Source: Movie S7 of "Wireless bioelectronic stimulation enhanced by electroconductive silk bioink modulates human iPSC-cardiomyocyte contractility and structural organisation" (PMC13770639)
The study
The authors make printable, electrically conductive hydrogels from silk fibroin and PEDOT:PSS, and test them as surfaces for culturing and wirelessly stimulating cardiomyocytes derived from human induced pluripotent stem cells (SFCi55 line).

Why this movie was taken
It is one of four bright-field movies (two hydrogels, each with or without stimulation) used for motion analysis of contractile activity on day 8. Cells were seeded on top of SF6PP12 (6 wt% silk, 0.12 wt% PEDOT:PSS). WES is wireless electrical stimulation: a copper electrode under the dish sends a 10 kHz signal in 5 ms bursts, twice per second, through the glass. Single panel, 4X objective, unstained, no colour markers. The methods give 15 frames per second for acquisition; the movie's playback speed is not stated and no clock or scale bar is visible in the supplied frames. "VEED" is a video-editor watermark.

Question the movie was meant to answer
What contraction-related movement, if any, occurs in this field, where, how often, and how does it compare between regions?

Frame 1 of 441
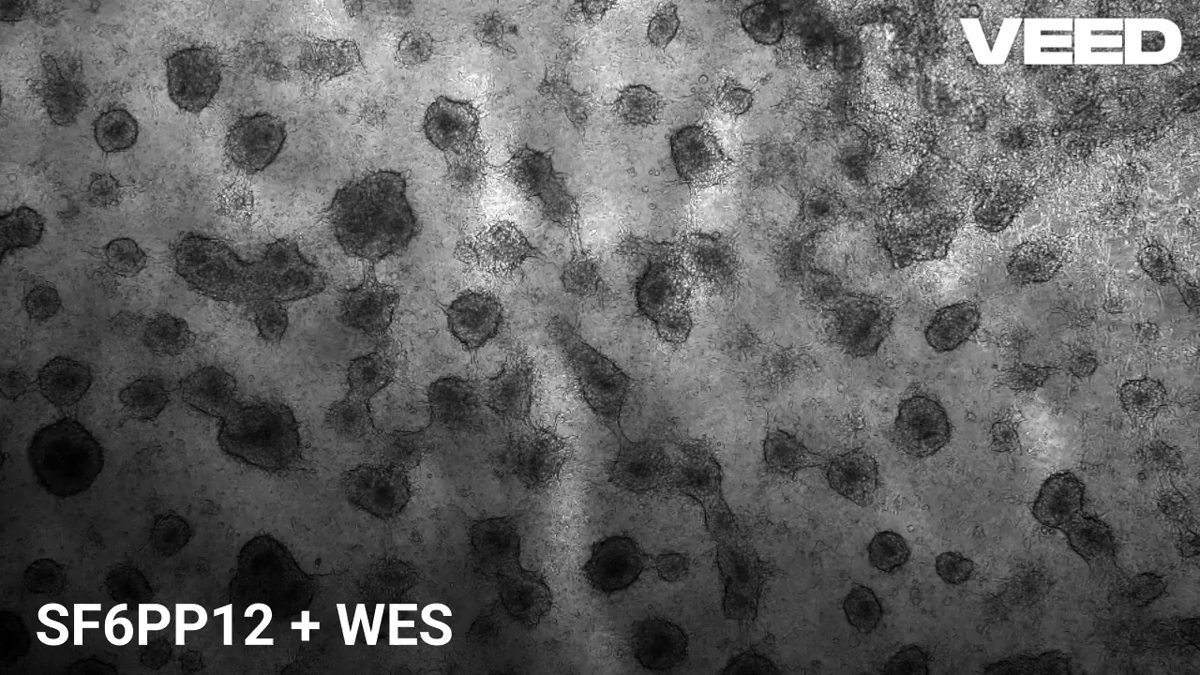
By day 8 on the silk/PEDOT:PSS gel, the stem-cell-derived cardiomyocytes sit mostly as compact clusters rather than one continuous sheet. Dozens of dense, rounded aggregates are scattered over the surface, dark because thick tissue blocks and scatters the light. The cells may have pulled together because their adhesion to each other, and their own contractile tension, outweighs their grip on the gel, or they may have been seeded as clumps; a single frame cannot tell. Some clusters form lobed masses that have probably merged, others are joined by tapering strands, and many look isolated; towards one corner the material becomes a rougher, more continuous layer that could be cells, gel texture or both.

In cardiomyocytes generally, an action potential admits calcium, the sarcoplasmic reticulum releases more, and the sarcomeres shorten. Gap junctions pass the excitation on, so a bridged group can beat as a unit, whereas separate clusters may each follow their own pacemaker cells. Pulses delivered twice per second could impose a common rhythm if they depolarise the cells to threshold, perhaps helped by the conductive gel.

The movie tests which clusters move, how often, and whether they move together. A single frame cannot show whether any cluster is contracted or relaxed, and the strands show physical contact, not electrical coupling.

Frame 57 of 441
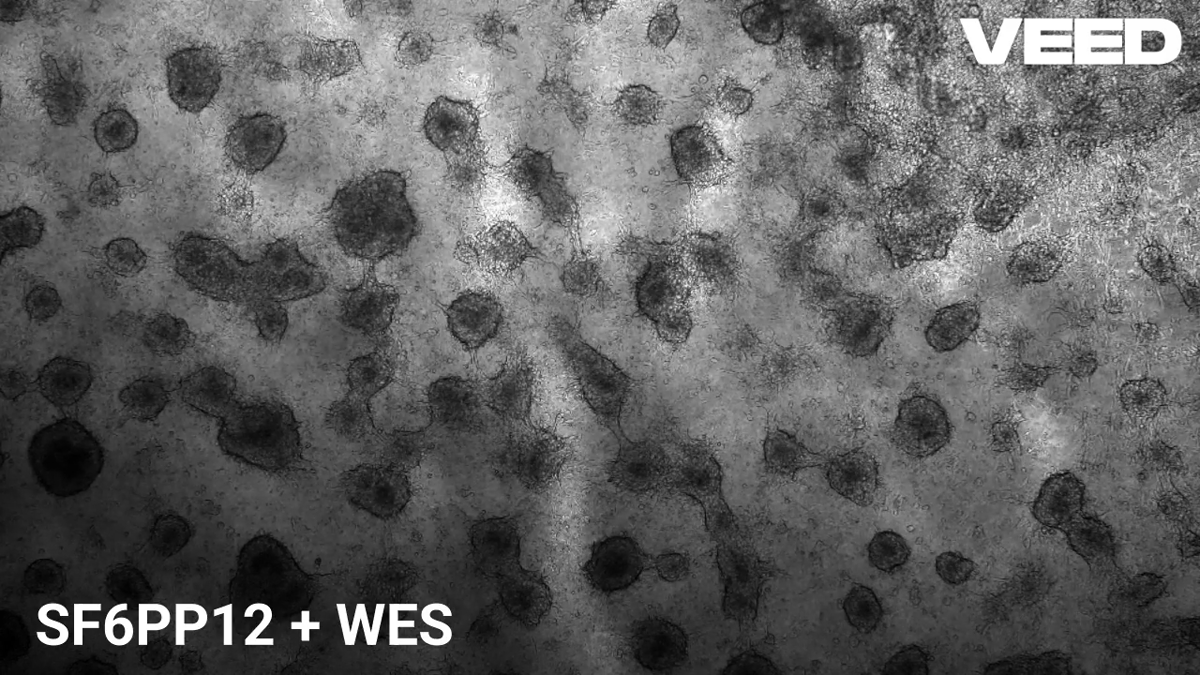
Nearly all the clusters are at rest, with their edges and bridging strands holding position, as heart muscle does between beats. The likely exception is one dark cluster bordering the rough layer: its free rim draws inward very slightly by about frame 10 and is back by about frame 45, while its neighbours stay still. That is what a small contraction and relaxation would look like, and it suggests this cluster is excited on its own rather than with the rest of the field. The shift is well under 1% of the field's smallest visible features at a glance, so it needs edge tracking to see and is tentative here.

Each camera image is held for about four frames. If one image is one exposure at 15 per second, this interval lasts about 0.9 s and includes one or two stimulation bursts, so most clusters did not answer each burst with visible shortening. They could be resting between slower beats, electrically silent, or excited without enough force to move their edges. A pause of this length is normal between spontaneous beats in stem-cell-derived cardiomyocytes.

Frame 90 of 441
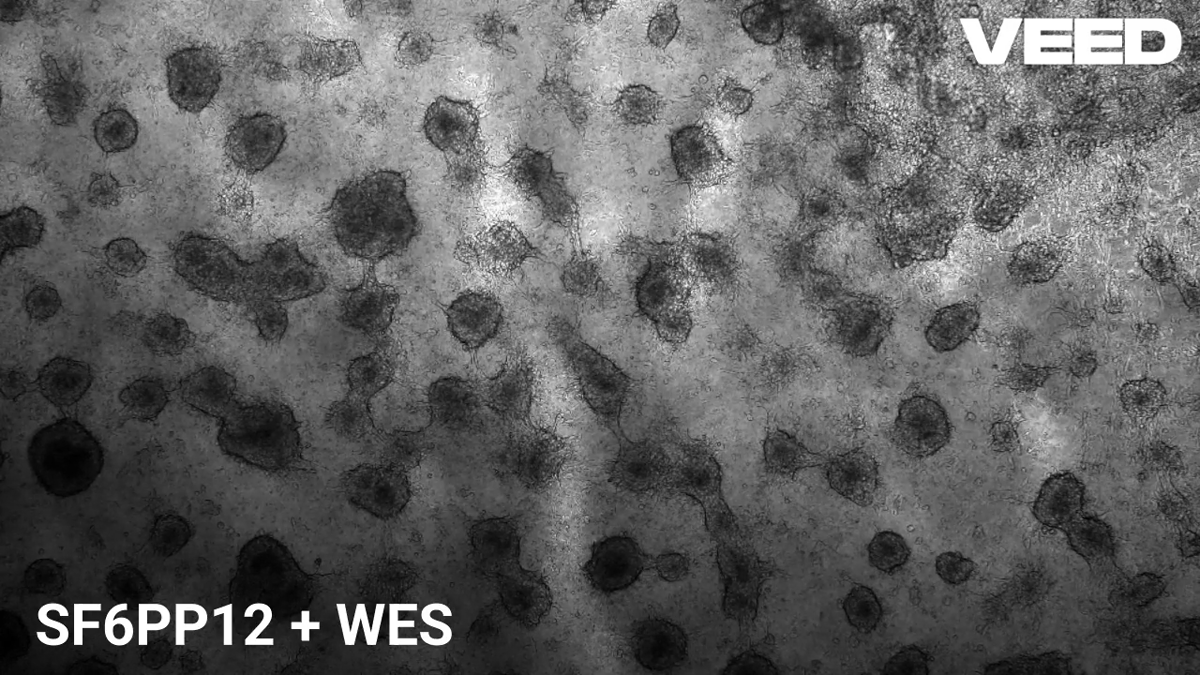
The clusters stay relaxed for most of this interval, then a contraction begins across part of the field. From about frame 87, clusters on the side where the rough layer lies start to move, while those on the far side are still at rest. Isolated, lobed and strand-linked clusters had all been quiet until then, so this is the first sign of excitation shared by more than one cluster.

The early start on one side suggests that excitation arises or arrives there first, rather than reaching every cluster at the same instant. A single small step cannot yet show whether it will spread. If each camera image, held for about four frames, is one exposure at 15 per second, the interval lasts about half a second, or one stimulation burst. The burst times are not marked in the movie, so whether this onset follows a burst or a spontaneous pacemaker cannot be read from the images.

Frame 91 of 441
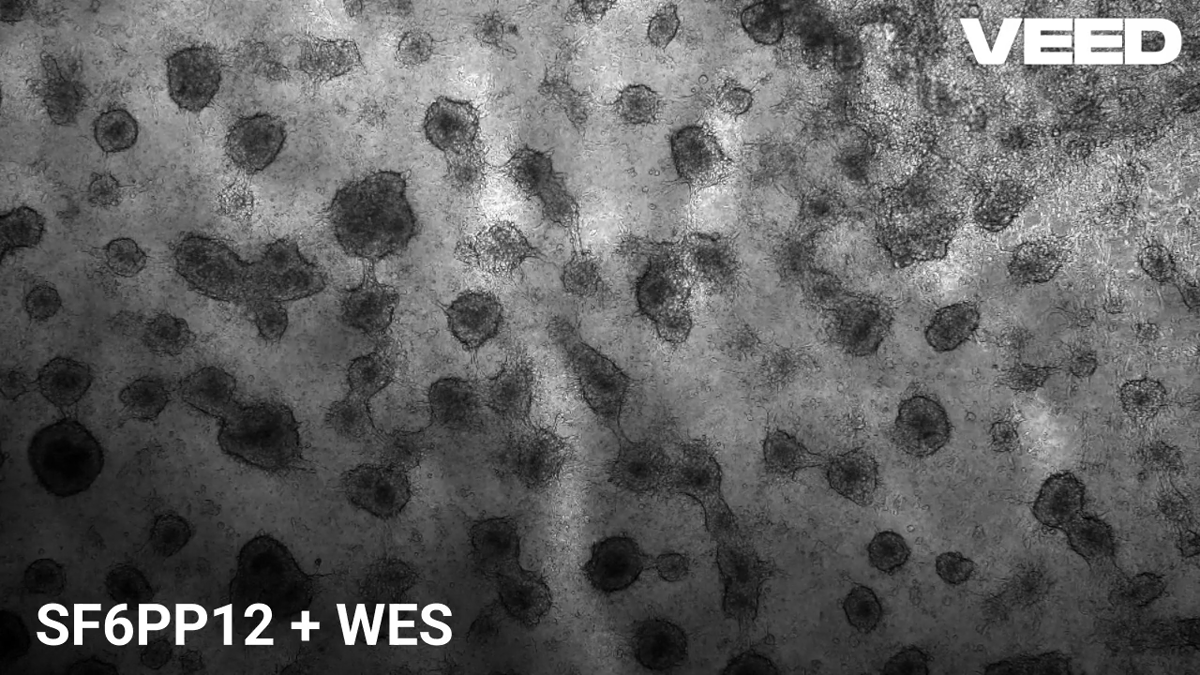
The clusters are contracting. Across this one step the movement roughly quadruples and becomes field-wide: rims of the large round aggregate, the elongated cluster and the two-lobed mass draw inward, by about 1% of the radius in the large aggregate. The clusters on the rough-layer side started first, and clusters across the centre and far side have now joined.

This is the fast phase of shortening, when calcium released inside the cells has switched on the sarcomeres. The rims move more than the gel between clusters and mostly toward each cluster's own centre, so the clusters are shortening actively and not simply being carried by a shifting surface. Although only one frame separates the two views, they are successive camera images, about 67 ms apart at 15 per second. Shortening that advances this far in one image is therefore close to the limit of what this recording can time.

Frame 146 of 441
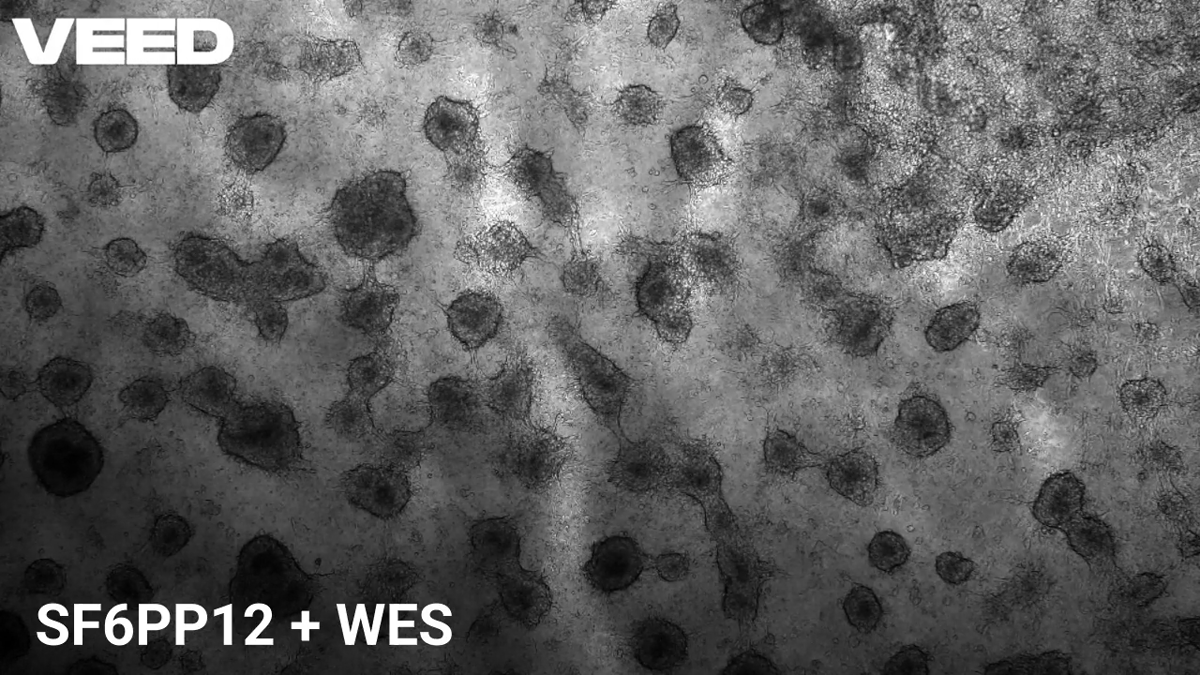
The clusters complete their first shared beat and relax. Shortening peaks near frame 103, falls to half by about frame 117 and is essentially gone by frame 133, after which every group rests. Rims move inward by only one or two percent of the radius even in the large round aggregate, which is why outlines look unchanged when single frames are compared.

If each camera image is one exposure at 15 per second, shortening takes about a quarter of a second from first movement to peak, and relaxation rather longer, with about 0.4 s spent above half-maximum. The slower fall fits calcium being pumped back into the sarcoplasmic reticulum and out of the cell, though calcium is not measured here. Clusters with no visible link contract together with bridged ones, so something couples them or drives them in common. The cluster beside the rough layer that moved earlier does not join in. Only this one shared beat has occurred in about 2.3 s, some four or five bursts, so the field is not following every burst.

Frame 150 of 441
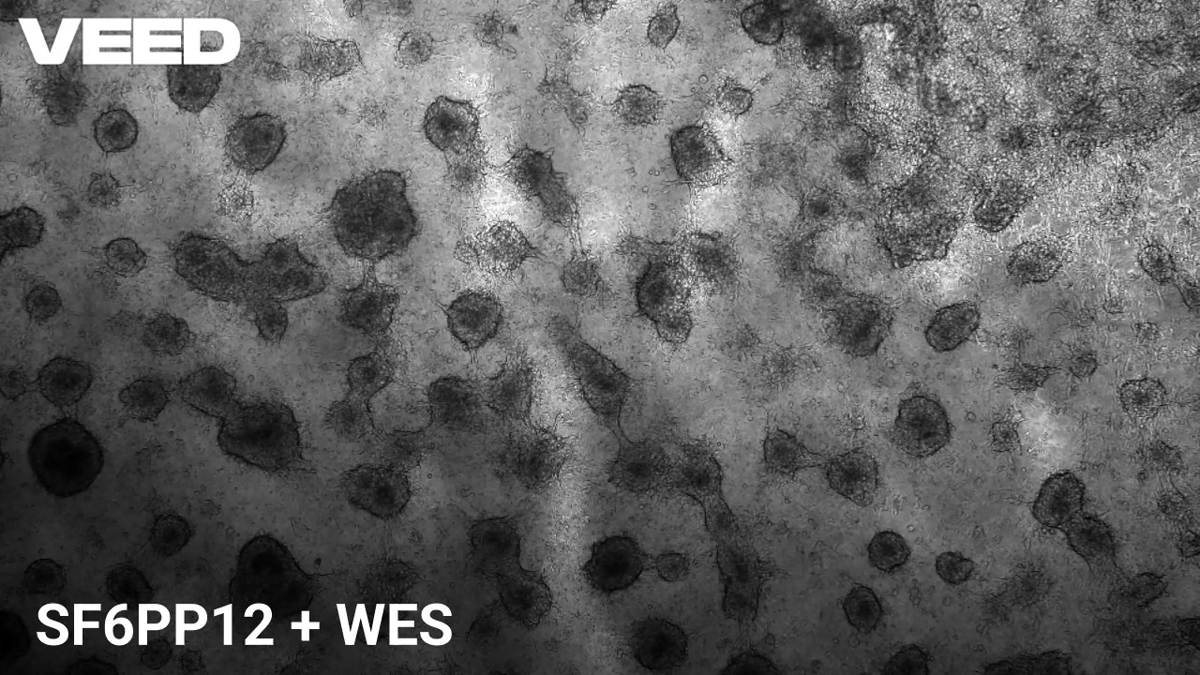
The clusters are relaxed, in the pause after their shared beat. The lobed mass keeps its notch, the large round aggregate does not pull on its forked tethers, and linked and isolated clusters rest alike.

These five frames hold only two different camera images, about 67 ms apart at 15 per second, so they sample one moment of rest rather than a stimulation cycle. They show that the tissue has returned to a steady resting length, with no lingering or repeated shortening, but they say nothing about whether the next burst will be followed by a beat.

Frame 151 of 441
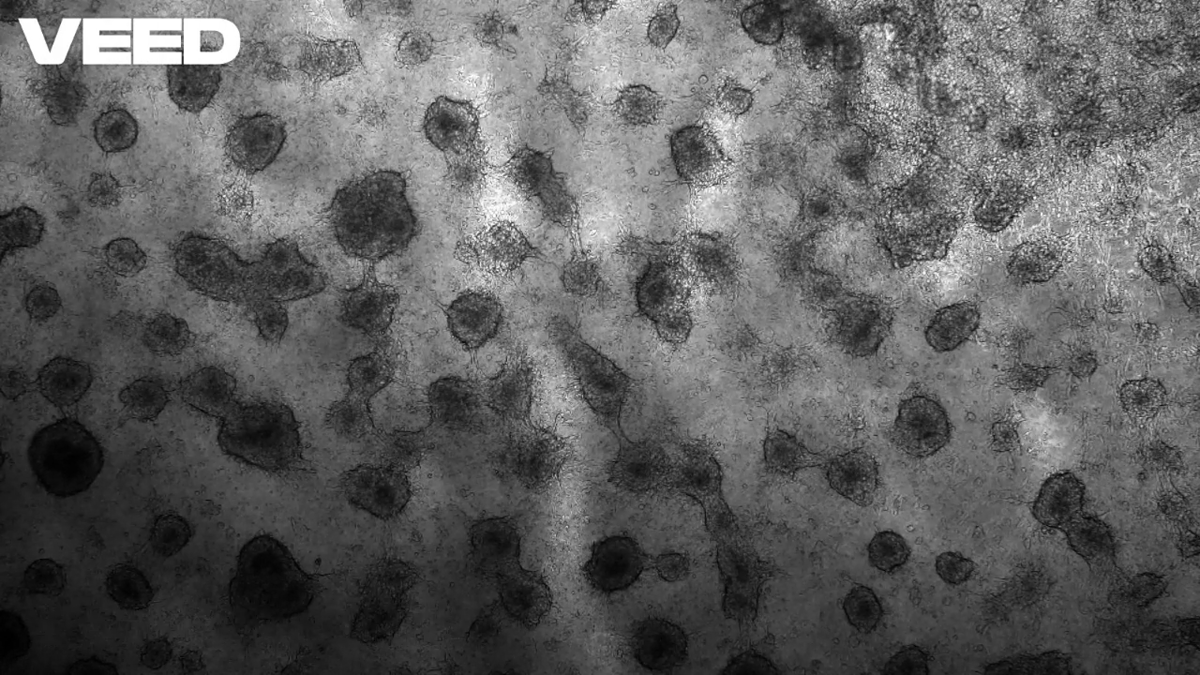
The clusters are still resting between beats. The lobed mass keeps its notch, the big aggregate joined to a smaller neighbour neither shortens nor pulls on it, and the fine processes around isolated clusters keep their reach. The only abrupt change is the caption disappearing, which motion analysis could mistake for activity in that region.

Its removal uncovers the rest of a large, pear-shaped aggregate with a thin process leaving its flank, and several smaller clusters around it. The aggregate's smooth, broad outline would fit cells compacted under cell–cell tension, or two clusters that merged earlier. Whether these newly exposed parts take part in the shared beat can only be judged from here on.

Since frame 146 only three different camera images have been shown, about 0.13 s of rest if they were taken at 15 per second, which is well within an ordinary pause between beats.

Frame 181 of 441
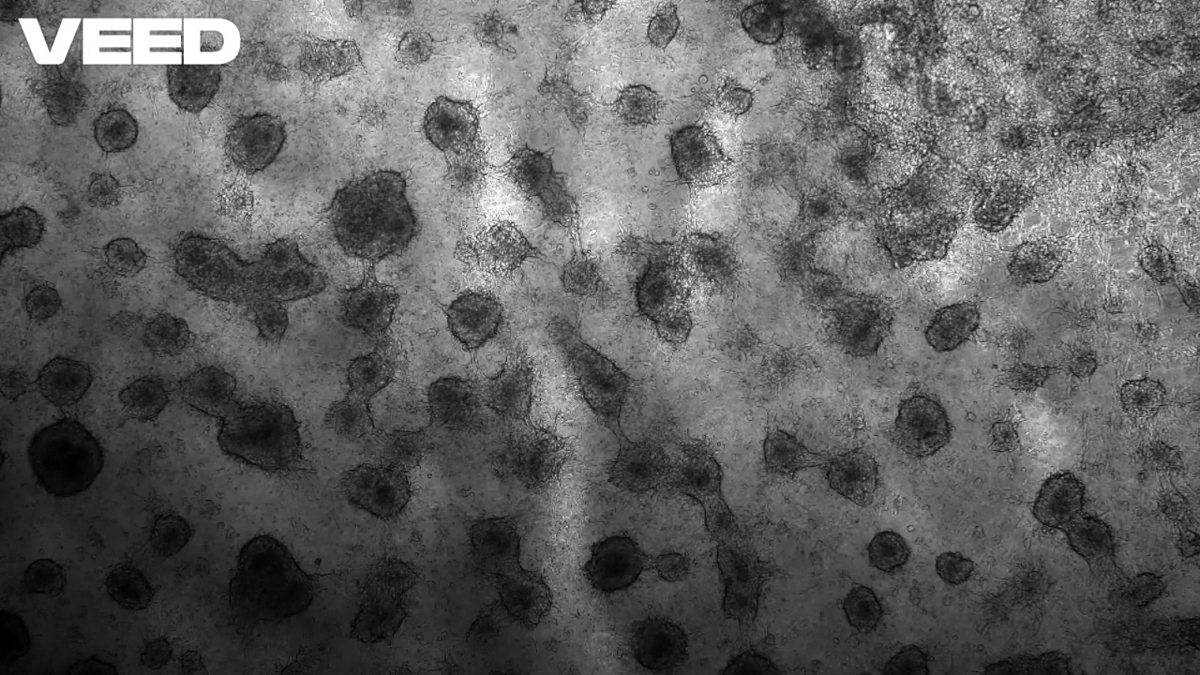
The clusters rest for most of this interval, and a second contraction starts at its end. The newly uncovered pear-shaped aggregate and its flank process are still, like the rest, until about frame 181, when the first small movements appear on the rough-layer side. The dark cluster beside the rough layer, which sat out the first shared beat, also begins to draw in, very slightly ahead of most of the field.

The same side leads again, which makes a consistent starting point more likely than chance differences between clusters. It could hold the fastest pacemaker cells, or be where excitation enters the field from outside the view. If each camera image is one exposure at 15 per second, this interval is about half a second, one burst long. The long quiet pause before it shows that the tissue relaxes fully between shared beats.

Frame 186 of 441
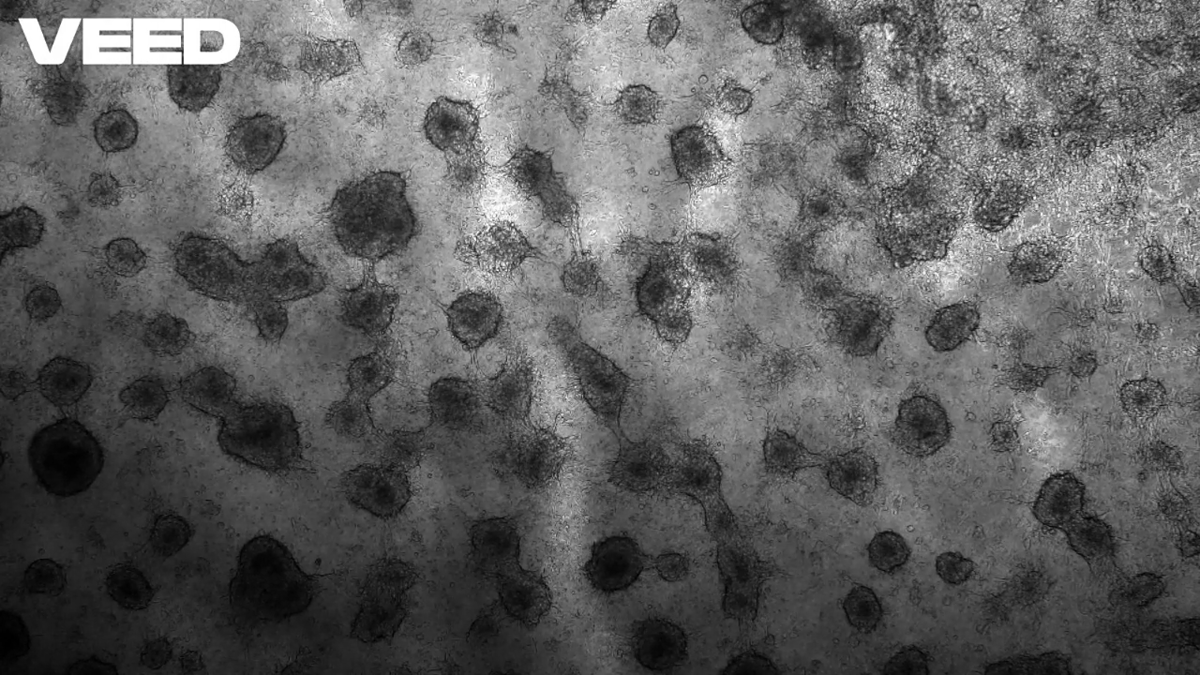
The clusters are in the fast shortening phase of their second shared beat. Across this step the movement roughly quadruples, just as it did early in the first beat, with the elongated aggregate, the large round aggregate and the two-lobed mass all being drawn in. Clusters on the rough-layer side are furthest ahead, and those on the opposite side follow.

The step from first movement to most of the shortening takes a single camera image, about 67 ms at 15 per second. The clusters are therefore recruited almost together, and any spread of excitation across the field is quick compared with the contraction itself. Fine processes and strands could carry that excitation between clusters, or each cluster could be mechanically prompted by its neighbours' pull through the gel; the timing alone does not separate these.

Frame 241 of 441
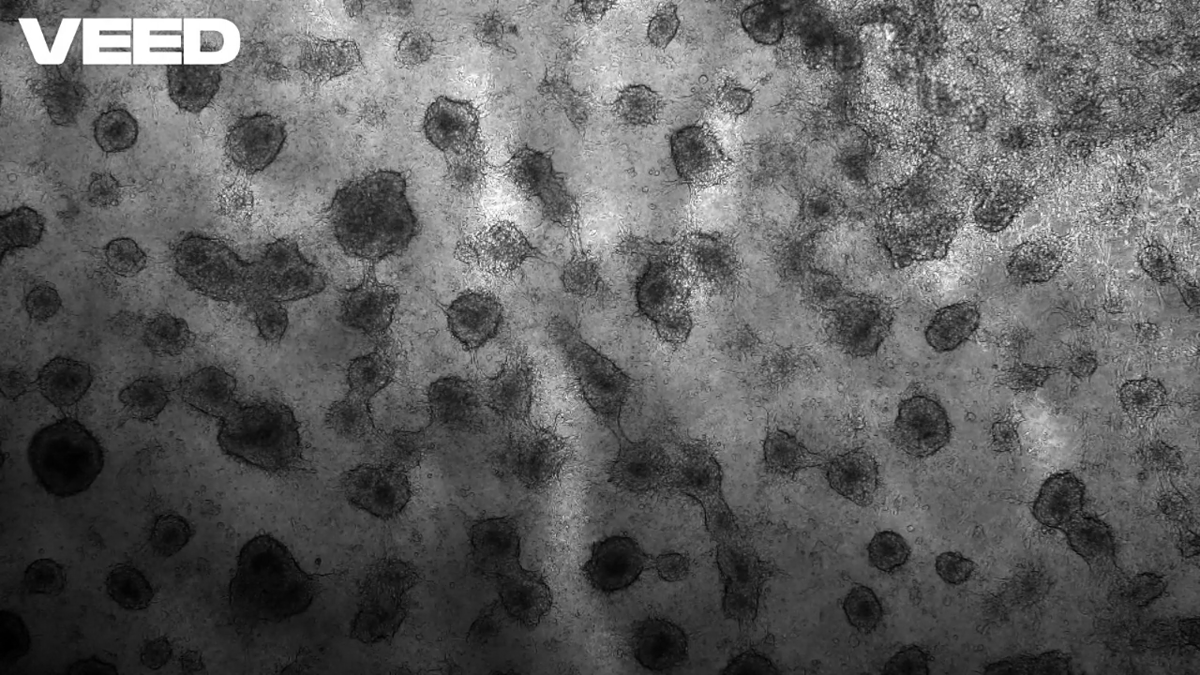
The clusters finish their second shared beat: shortening peaks near frame 199, halves by about frame 211, and the field is at rest again by about frame 228. The large round aggregate shortens most clearly, its rim drawing in by about 1.7% of its radius nearly all the way round. Its edge pulls away from the smaller partner, which barely moves, so the forked tethers between them lengthen by a similar percentage. The pear-shaped aggregate and its flank process move in the same beat.

This beat follows the first by about 95 frames, or 1.5 s if each camera image is one exposure at 15 per second. Most tracked clusters took part in both, including ones with no visible bridge.

The dark cluster beside the rough layer is different. It contracted slightly earlier this time, peaking near frame 190, but did not move during the first shared beat. Its near-coincidence with the field is therefore probably chance, and it seems to follow its own pacemaker.

